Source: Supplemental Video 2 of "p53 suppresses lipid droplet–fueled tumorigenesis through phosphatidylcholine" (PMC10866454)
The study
The authors ask how the tumour suppressor p53 affects phosphatidylcholine synthesis, lipid droplets and liver tumours when choline is scarce, using mice and the human liver cancer line HepG2 with (p53+/+) or without (p53-/-) p53.

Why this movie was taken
Videos 1 and 2 are cited together as time-lapse confocal microscopy of lipid droplets in p53+/+ and p53-/- cells. The accompanying experiment uses HepG2 cells deprived of choline, given oleate (200 µM in the related figure) to load them with fat, and stained with BODIPY, a neutral-lipid dye. The file's caption does not say which genotype is shown; it may be p53-/-, but this is unsure. Single panel: green is presumably BODIPY-stained lipid droplets, over a grey image that is probably transmitted light. 96 frames; frame interval, total duration and scale are not given, and no clock or scale bar is visible in the first and last frames.

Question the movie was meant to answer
How do the number, size and position of lipid droplets behave over time in these cells, and do droplets interact with one another?

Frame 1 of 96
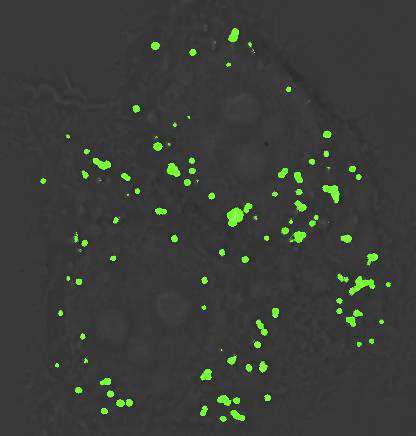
These are probably a few adjoining HepG2 liver cancer cells storing fat in lipid droplets. Each droplet is a core of triglyceride and sterol ester, which BODIPY stains, wrapped in a phospholipid monolayer. Oleate drives triglyceride synthesis, so the core expands and the monolayer must grow with it. Phosphatidylcholine is the main phospholipid that covers this surface and keeps droplets apart. In other cells, when choline is short and phosphatidylcholine runs low, the poorly covered droplets tend to coalesce into fewer, larger ones with less surface per volume. The experiment asks whether p53 changes this balance; the genotype here is uncertain.

The cells already hold about eighty separate droplets or droplet groups, so storage was well under way before filming began. Many are small, round and separate, while others form doublets, chains and lobed clusters, with an especially large mass near the centre of the group. Droplets lie in the cytoplasm around two nearly empty areas, each containing a pair of faint round bodies, probably nucleoli within nuclei. The lobed outlines suggest droplets touching rather than fully merged, since a fused droplet should round up. The saturated signal hides boundaries, however, so only later frames can separate docking from fusion.

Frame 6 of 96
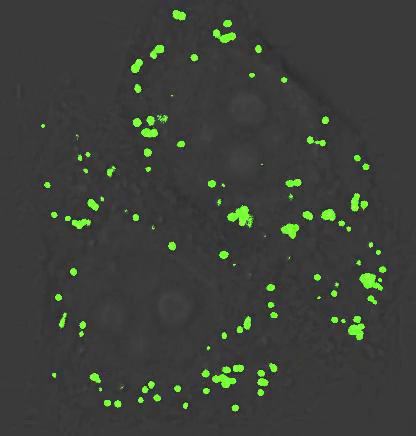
The cells are rearranging their fat stores without an obvious change in how much they hold. Droplets shift so far between frames that most cannot be followed individually, while the probable nucleoli barely move, so this is transport through the cytoplasm rather than drift of whole cells. In other cells, kinesin and dynein carry droplets along microtubules; that probably contributes here, alongside cytoplasmic flow and random motion. By frame 6 more droplets line the far flank of the upper cell and curve beneath the lower cell's nuclear area, which they still do not enter.

The clusters look largely reversible. The large mass between the two nuclear areas is compact at frame 2, separates into lobes at frame 3, is a short chain at frame 4, then regroups by frame 5. This supports the earlier reading of docking over fusion, although members may be exchanging or leaving the optical section. The compact mass near the outer edge could be packed or merged droplets; no fusion is resolved yet.

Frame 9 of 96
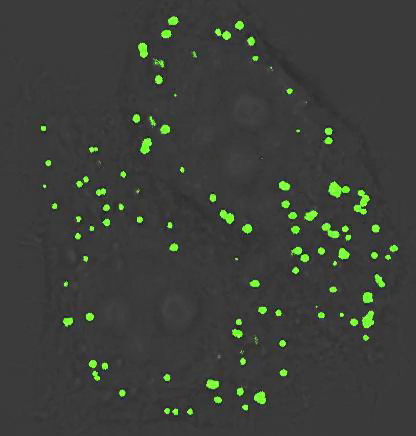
The cells are loosening several of their droplet groups, which again favours reversible contact over fusion. Between the two nuclear areas, the lobed mass stretches into a chain, breaks into about three bodies by frame 8, and is a doublet with a separate droplet by frame 9. On the far left, clumps give way to scattered single droplets. Fused triglyceride cores would not be expected to separate this easily, so these droplets probably still have their own phospholipid coats and are held by weak tethers or crowding. The outer-edge mass, which I thought might be merged, also loses its compact form, although droplets leaving the optical section could contribute.

Beside the lower cell's nuclear area, droplets form a curved file in frames 7 and 8 that is scattered by frame 9. They may briefly share a microtubule path or be confined along a nuclear or cell border; neither is labelled. A few bodies remain large and compact, but none can be traced to a merger.

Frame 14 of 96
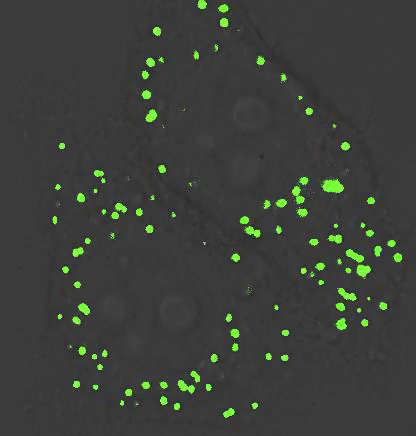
The cells are spreading droplets around their nuclei while keeping one crowded store in the cytoplasm along the outer flank. By frame 14, many droplets trace a broken arc around the side and base of the lower cell's empty area, and others line both flanks of the upper one. This strengthens the reading that these areas are nuclei whose envelopes exclude droplets. Individual positions still change every frame, so the arc is a shifting population, probably mixing microtubule transport with confinement in a thin strip of cytoplasm.

In the crowded store, a long chain near the cell edge at frame 12 becomes a curved file at frame 13, then a shorter chain beside a lobed mass, again favouring reversible contact. One large body beside the upper nucleus differs: a similar mass is present in every frame and looks wider by frames 13 and 14. It probably is a longer-lived cluster gaining neighbours, but it has not rounded up, so fusion remains unproven.

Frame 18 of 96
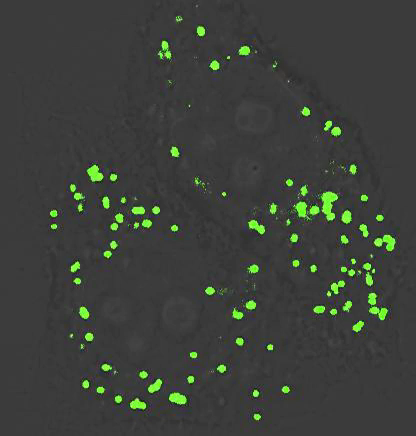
The cells keep breaking and remaking contacts between droplets, and now even their most persistent store proves divisible. The large body beside the upper nucleus, which I called a longer-lived cluster, turns lengthwise at frame 15, parts into two elongated bodies at frame 16 and is a lobed mass beside separate droplets by frame 18. A merged triglyceride core would be held round by surface tension, so this is better explained as many coated droplets that stay crowded there while changing neighbours. What persists may be the site, perhaps a microtubule-rich region or a pocket of endoplasmic reticulum, rather than the group.

In the outer-flank store, droplets form a ring around an open gap at frame 16 and are mostly scattered by frame 17. Below the lower nucleus, droplets gather into a few larger lobed groups by frame 18, still unrounded. Faint speckle near the main cluster probably marks out-of-plane droplets, so fewer bodies need not mean fusion.

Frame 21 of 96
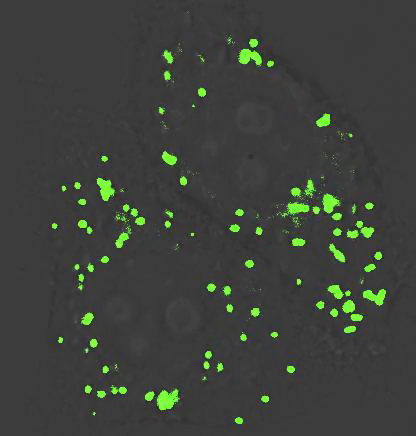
The cells are gathering droplets at several sites at once, most steadily beneath the lower nucleus. Separate lobed groups there at frame 18 draw together over the next two frames, and by frame 21 they form one broad mass while the arc beside it thins. Droplets at the top of the upper cell also converge into a lobed cluster. Inward transport along microtubules could do this, as could sticking after chance contact; poor phosphatidylcholine cover might favour sticking, but the movie cannot show that. The uneven outlines still suggest docking. In the outer store, a large mass at frame 19 gives way to smaller bodies at frame 20 and another lobed group at frame 21. One rounder, larger body there is a fusion candidate, but it has no traceable parents.

Several solitary droplets on the lower cell's inner flank shift only slightly and can be followed, so mobility is uneven. Some droplets are probably tethered, perhaps to endoplasmic reticulum, while others travel.

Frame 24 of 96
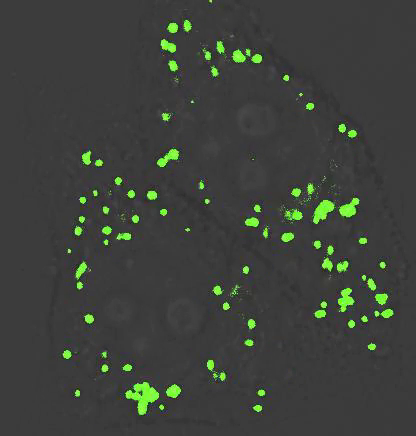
The cells keep regrouping droplets, and the gathering beneath the lower nucleus now looks like aggregation rather than coalescence. That mass parts into two bodies at frame 22 and by frame 24 is a branched cluster with small gaps inside it, which a single merged core would not keep. A rounder, larger body sits beside it, but its parents cannot be traced. The fusion candidate I noted in the outer store has also lost support: lobed and separate bodies occupy that region from frame 22 onward.

In the upper cell, the compact group on the outer flank is replaced by single droplets strung between nucleus and cell edge, while more droplets collect in the opposite upper corner. Microtubule transport could move droplets through this thin strip, though confinement alone would also align them. The crowded site beside the upper nucleus persists as two large bodies, again with changing shapes, supporting a stable location with shifting occupants.

A tiny droplet also becomes stained within the upper nuclear area from frame 22, where only an unstained dark speck lay at frames 20 and 21. It may sit above or below the nucleus, but it qualifies my reading that nuclei exclude droplets.

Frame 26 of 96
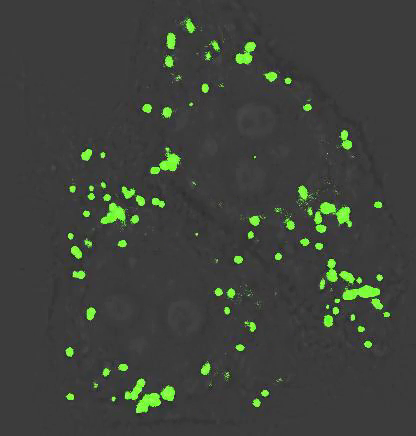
The cells are gathering droplets at some sites while breaking up groups at others, so clustering looks like a local, two-way exchange. In the lower cell's upper cytoplasm, scattered single droplets crowd together by frame 25 and form a lobed cluster by frame 26, and the outer store assembles a long, waisted bar. Beside the upper nucleus, a crescent-shaped mass gives way to one large body and a curved string of smaller ones, as expected if the crescent was docked droplets.

The rounder body beneath the lower nucleus, whose origin I could not trace, appears joined to its neighbours at frame 25 but is distinct again at frame 26, which also favours contact over fusion. On the lower cell's inner flank, a compact droplet appears where there was only speckle, beside a neighbour that barely moved. This supports the idea that speckle marks droplets outside the focal plane, so vertical movement probably accounts for some apparent gains and losses.

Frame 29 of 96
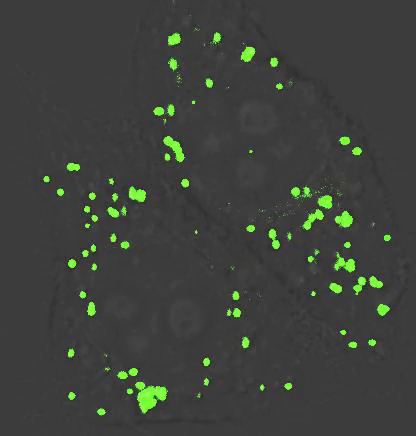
The cells keep their clusters mostly short-lived: two of the groups that had just assembled come apart again, while the one beneath the lower nucleus tightens. The waisted bar in the outer store shortens to a lobed block, shrinks, and by frame 29 is replaced by smaller bodies and doublets. The cluster above the lower nucleus scatters by frame 27. Between the nuclei, two neighbouring droplets give way to one larger body at frame 28, then a doublet and a single droplet at frame 29. If these are the same droplets, that brief "merger" was contact or overlap.

Beneath the lower nucleus, the rounder body can no longer be separated from the branched cluster, but the mass changes outline each frame and stays notched, so packing remains likelier than fusion. At the top of the upper cell, a three-lobed group has become one oval body, a fusion candidate only if it rounds up and persists.

Speckle under the upper nucleus forms a band at frame 28, so some may be weakly stained membrane, perhaps endoplasmic reticulum, rather than out-of-plane droplets as I proposed.

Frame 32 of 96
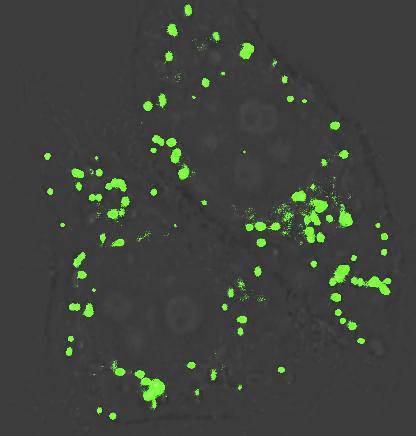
The cells are arranging droplets into files, which suggests their movement is guided as well as random. In the outer store, a curved string reaches toward the crowded site beside the upper nucleus at frame 31. By frame 32 a beaded row and a second curved file extend from the store instead. Droplets sharing microtubule tracks could line up this way, though adhesion into chains is also possible. A broad mass near the cell edge at frame 31 is replaced by this branched row, again favouring docking.

Two fusion candidates weaken. The oval body at the top of the upper cell persists but is two-lobed at frame 32, and the cluster beneath the lower nucleus opens into an arch at frame 30 before compacting again.

Speckle under the upper nucleus thickens into a patch by frame 31 and remains at frame 32. Its persistence there fits stained membrane or tiny new droplets, but droplets just out of focus remain possible.

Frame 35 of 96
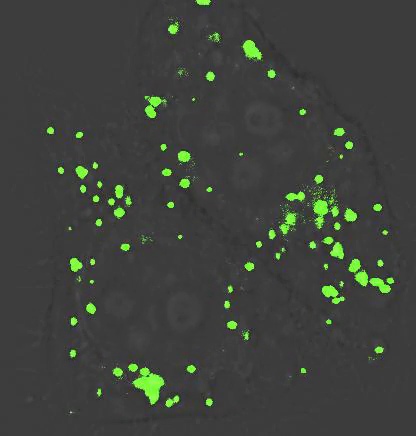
The cells keep packing and unpacking droplets, and two groups that briefly looked merged do not stay that way. The cluster beneath the lower nucleus compacts at frame 33, then becomes notched and, by frame 35, wedge-shaped; the body at the top of the upper cell looks oval at frames 33 and 34, then stretches into lobes. A fused core should stay round, so docking or overlap still fits better. On the upper cell's inner flank, two bodies touch at frame 33 and part by frame 34.

The files are also short-lived. The outer store's branched row and curved file break up by frame 33, and a diagonal chain has replaced them by frame 35. Tracks or adhesion could both align droplets this transiently.

Under the upper nucleus, speckle condenses around two compact bodies. A droplet near the top of the upper cell is also replaced by speckle in about the same place, which shifts my reading back toward out-of-focus droplets, although stained membrane may contribute.

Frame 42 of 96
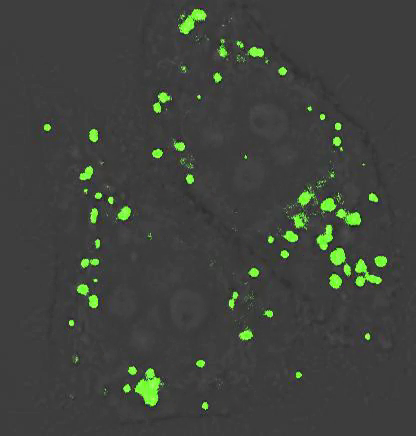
The cells are still assembling and releasing droplet groups, and the outer store now shows this clearly. Droplets lying apart at frame 37 join a lobed row by frame 39 and a tight rosette around a small gap at frame 40. By frame 42 the rosette has opened into single bodies and short chains. Merged cores would not be expected to come apart like this, so these droplets probably kept their phospholipid coats.

Two larger bodies on the store's inner side behave differently: both look lobed earlier but are rounder by frame 42, roughly in place. Surface tension would round a fused core, making these the best fusion candidates so far, although tight packing or rotation could look the same.

At the top of the upper cell, two droplets run side by side, touch by frame 40 and remain a two-lobed pair, a contact with visible parents but no completed fusion. The cluster beneath the lower nucleus persists and stays notched, while its satellites thin out; some may have joined it.

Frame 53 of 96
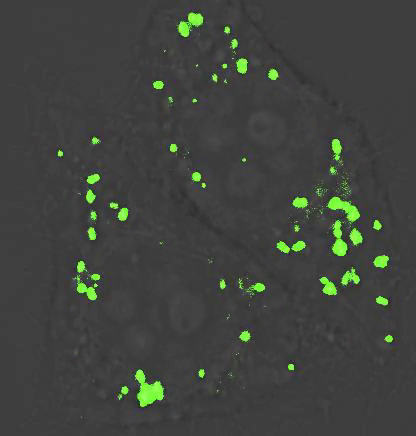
The cells are turning some brief droplet contacts into steadier associations, and more droplets can now be followed than early in the movie. On the upper cell's outer flank, two droplets touch at frame 46, part at 47 and then stay joined from 49 to 53. They remain elongated rather than rounding up, so this is probably docking, although slow fusion is possible. Beside the upper nucleus, two large droplets and the small one between them close up into a continuous lobed band by frame 53, another contact with visible parents. Below and to the outer side of that nucleus, two droplets apart at frame 50 join at 51, share one compact outline at 52 and are apart again at 53, so a single outline can hide two intact droplets.

My two fusion candidates in the outer store now differ. One stays compact while smaller droplets line up against it, as a single large droplet might. The other joins a lobed mass at frames 46 and 47, then separates, showing reversible docking. The pair at the top of the upper cell parts slightly and touches again, suggesting a loose tether. On the lower cell's outer flank, scattered droplets settle into a single file, perhaps along a microtubule bundle or in a narrow strip of cytoplasm. Fewer droplets are in view, but movement out of focus could explain that as well as fusion.

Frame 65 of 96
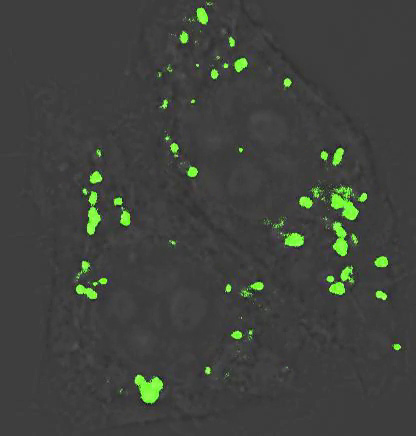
The cells now hold one of these repeating contacts together for longer, though it still reads better as docking than fusion. Below and to the outer side of the upper nucleus, the two droplets that parted at frame 53 are back together at 54 and share one outline through frame 65. The joined body first covers about the same area as the two droplets together, as expected if they lie side by side; two equal spheres that fused would cover roughly a fifth less. It also matches the compact outline at frame 52 that came apart a frame later. Outlines are saturated and keep changing, so a true merger after frame 54, which scarce phosphatidylcholine could favour, remains possible.

Nearby contacts also look like docking. The band I called steadier pinches almost apart at frames 54 and 55 and is still two-lobed at 65, and in the outer store a small droplet parts from and rejoins its larger neighbour repeatedly. Beneath the lower nucleus a satellite separates from the cluster at frames 58 and 59, then rejoins, so that three lobes are visible again by 65.

One store droplet fades to speckle by frame 65, while a droplet of the top pair fades at 63 and reappears at 65. This strengthens the out-of-focus reading, so lost droplets alone cannot count as fusions.

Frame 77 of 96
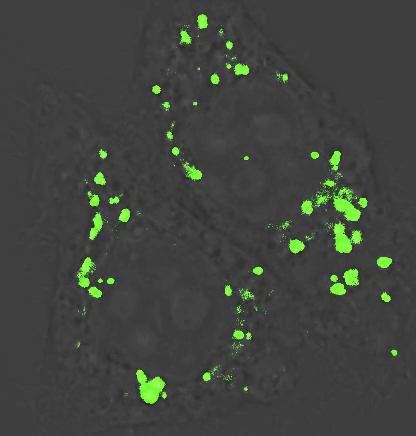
The cells are holding most droplets near fixed sites now, and docked groups persist without completing fusion. Nearly every large droplet can be followed from frame 65 to 77, the end of a slowing that has been gradual, so tethering may have increased or motor-driven transport slowed; stress from repeated imaging could also do this. The unstained cytoplasm around both nuclei also looks more granular, with more pale vesicle-like bodies, which could be swollen vesicles, a stress response or a slight focal change. One droplet on the lower cell's inner flank still moves a short way toward the upper cell.

The pair below the upper nucleus that rejoined at frame 54 keeps one outline. It carries a nub at frames 73 and 75 but is rounder by 77; rotation of a docked pair could look the same as a rounding merged core. The two-lobed band separates at frame 67, then rejoins and stays lobed. The cluster beneath the lower nucleus also keeps its lobes.

Speckle beside the outer store becomes a compact body, and a patchy body below it fills in. These gains fit droplets moving into focus better than rapid fat synthesis, though the wider speckle under the upper nucleus may include membrane or tiny droplets.

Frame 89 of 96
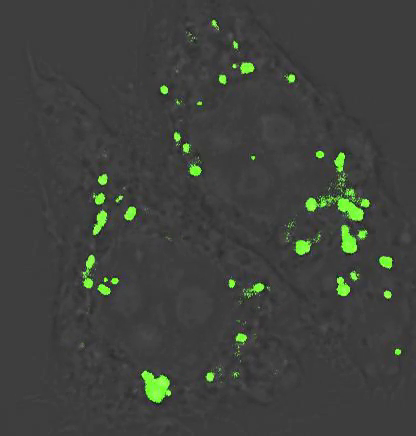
The cells keep most of their fat at fixed, docked sites, and the droplet losses here probably reflect focus rather than fat breakdown. Through frame 85 nearly every large droplet holds its place. By frame 87 a big body in the outer store is reduced to a small, speckled one, and the top pair, which has been shrinking since about frame 79, is almost gone. The store body is partly restored at frame 88 before shrinking again, which a focal shift or vertical movement explains more easily than lipolysis, although the frame interval is unknown.

The joined body below the upper nucleus is drawn out by a speckled strand at frames 85 and 86 and is fairly round again at 89, so its outline does not settle whether its two droplets have merged. The two-lobed band and the cluster beneath the lower nucleus stay lobed, and two outer-store droplets now touch without merging.

On the lower cell's inner flank, one droplet travels away from the upper cell in two short moves, with a pause from 79 to 85. This would fit intermittent motor transport, although tether release is possible. Its neighbour shifts much less, so mobility remains individual.

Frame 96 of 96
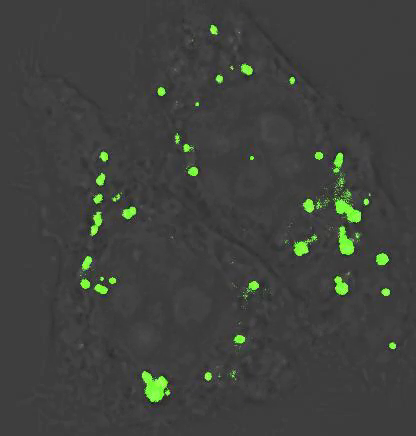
The cells end the movie with most fat in droplets that stay docked and hold their places, while a few droplets leave or enter view. One becomes compact where speckle lay at the upper end of the lower cell's outer file, while one beside the outer store and one on the inner flank fade gradually over several frames. Such gains and losses fit vertical movement better than fat synthesis or breakdown.

The lobed band and the cluster beneath the lower nucleus are still notched. Beside the outer file, an oval droplet now looks two-lobed, so a single outline can hide a docked pair. The joined body below the upper nucleus is elongated by neighbouring signal at frames 93 and 94 and compact again at 96; fusion of its two droplets remains unproven.

The tiny droplet within the upper nuclear area is still there. It may lie above or below the nucleus, but oleate-fed hepatoma lines, HepG2 included, are known to form nuclear droplets [PMC6349838].

Overall, the movie shows abundant reversible contact and no convincing fusion. With the genotype uncertain, it cannot by itself reveal p53's effect.

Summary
These probable HepG2 cells store oleate-derived fat in droplets with a neutral-lipid core and a phospholipid coat. Scarce phosphatidylcholine should leave those coats incomplete and favour coalescence. At frame 1 the cells hold about eighty droplets or groups around two nuclei. Through about frame 35, droplets move so far between frames that most cannot be followed. Groups form, stretch into chains and come apart, as docking would predict. A cluster gathers beneath the lower nucleus from frame 18 and is a persistent mass from about frame 24. Droplets then slow gradually, and by 65–77 nearly all large ones hold their places, some as lasting lobed groups, while the unstained cytoplasm becomes more granular. One adjacent pair joins at 51–52, parts at 53, rejoins at 54 and shares one outline to the end. The count stays near 80–90 until about frame 25, falls to about 40 by frame 58 and then levels off. Grouping, coalescence, movement out of focus, lipid turnover or dye bleaching could each contribute. No clock is shown, so rates are unknown.

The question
The movie answers this partly. Visible number roughly halves (about 85 bodies over frames 1–22, about 40 after frame 58), but total stained area changes much less (a modest rise to about frames 25–40, then back near the starting level, lowest at the end). Large bodies and groups go from about 30% of the stained area to about 70%. The fat is therefore mostly regrouped into fewer outlines, although saturated signal makes a docked group look like one large droplet. Droplets stay mainly around the nuclei and in the outer store, and become less mobile. They clearly interact: the rosette at frames 40–42 assembles and opens, and the lobed band at 53–96 parts and rejoins. No fusion is convincing: the best candidate, the pair at 50–54, had already looked single and come apart, and on rejoining covers the combined area of its parents. Undetected fusion could still contribute to the trend. Fading droplets at 58–65 and 79–89 limit counting. In the companion movie (Video 1) droplets are more numerous through the middle of the movie, the count rising from about 50 to over 90 near frame 54 before falling to about 40, and less of the stained area lies in large bodies. Scale, starting load and focus may differ and genotype is not labelled in either file, so p53's effect cannot be judged.

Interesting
1. Droplets become steadily less mobile. The share of bodies lying within about a droplet radius of one in the previous frame rises from about 20% early to 40% by frames 32–42, 70% by 53–65 and 80% after 65. The companion movie slows too, from a slower start, so this is probably not particular to one genotype. Droplets may become tethered, or microtubule transport may slow; light stress, which the granular cytoplasm might also reflect, or a changed frame interval could explain it. I am confident of the change, not its cause. Test with timed tracking, lower light, and microtubule and endoplasmic reticulum markers, with nocodazole.

2. A small droplet stays attached to, or repeatedly rejoins, a larger one in the outer store (frames 50–96). In other cells Cidec at such interfaces lets lipid flow from the smaller to the larger droplet [PMC9989828]. Here, whenever the two are apart between frames 52 and 83, neither changes measurably in outline, so contact alone does not appear to move much lipid, although slow transfer could be missed. Test by bleaching fluorescent fatty acid in one partner, measuring volumes in z-stacks, and depleting CIDEB, the liver form, or CIDEC.

3. A tiny droplet lies within the upper nuclear area from frame 22 to the end, where a dark speck lay just before. It could be a nuclear droplet; in hepatoma cells these recruit CCTα and activate phosphatidylcholine synthesis [PMC6349838], the pathway choline shortage limits. Confidence is low, since it may lie above or below the nucleus. Test with z-stacks, a lamin marker and CCTα staining.

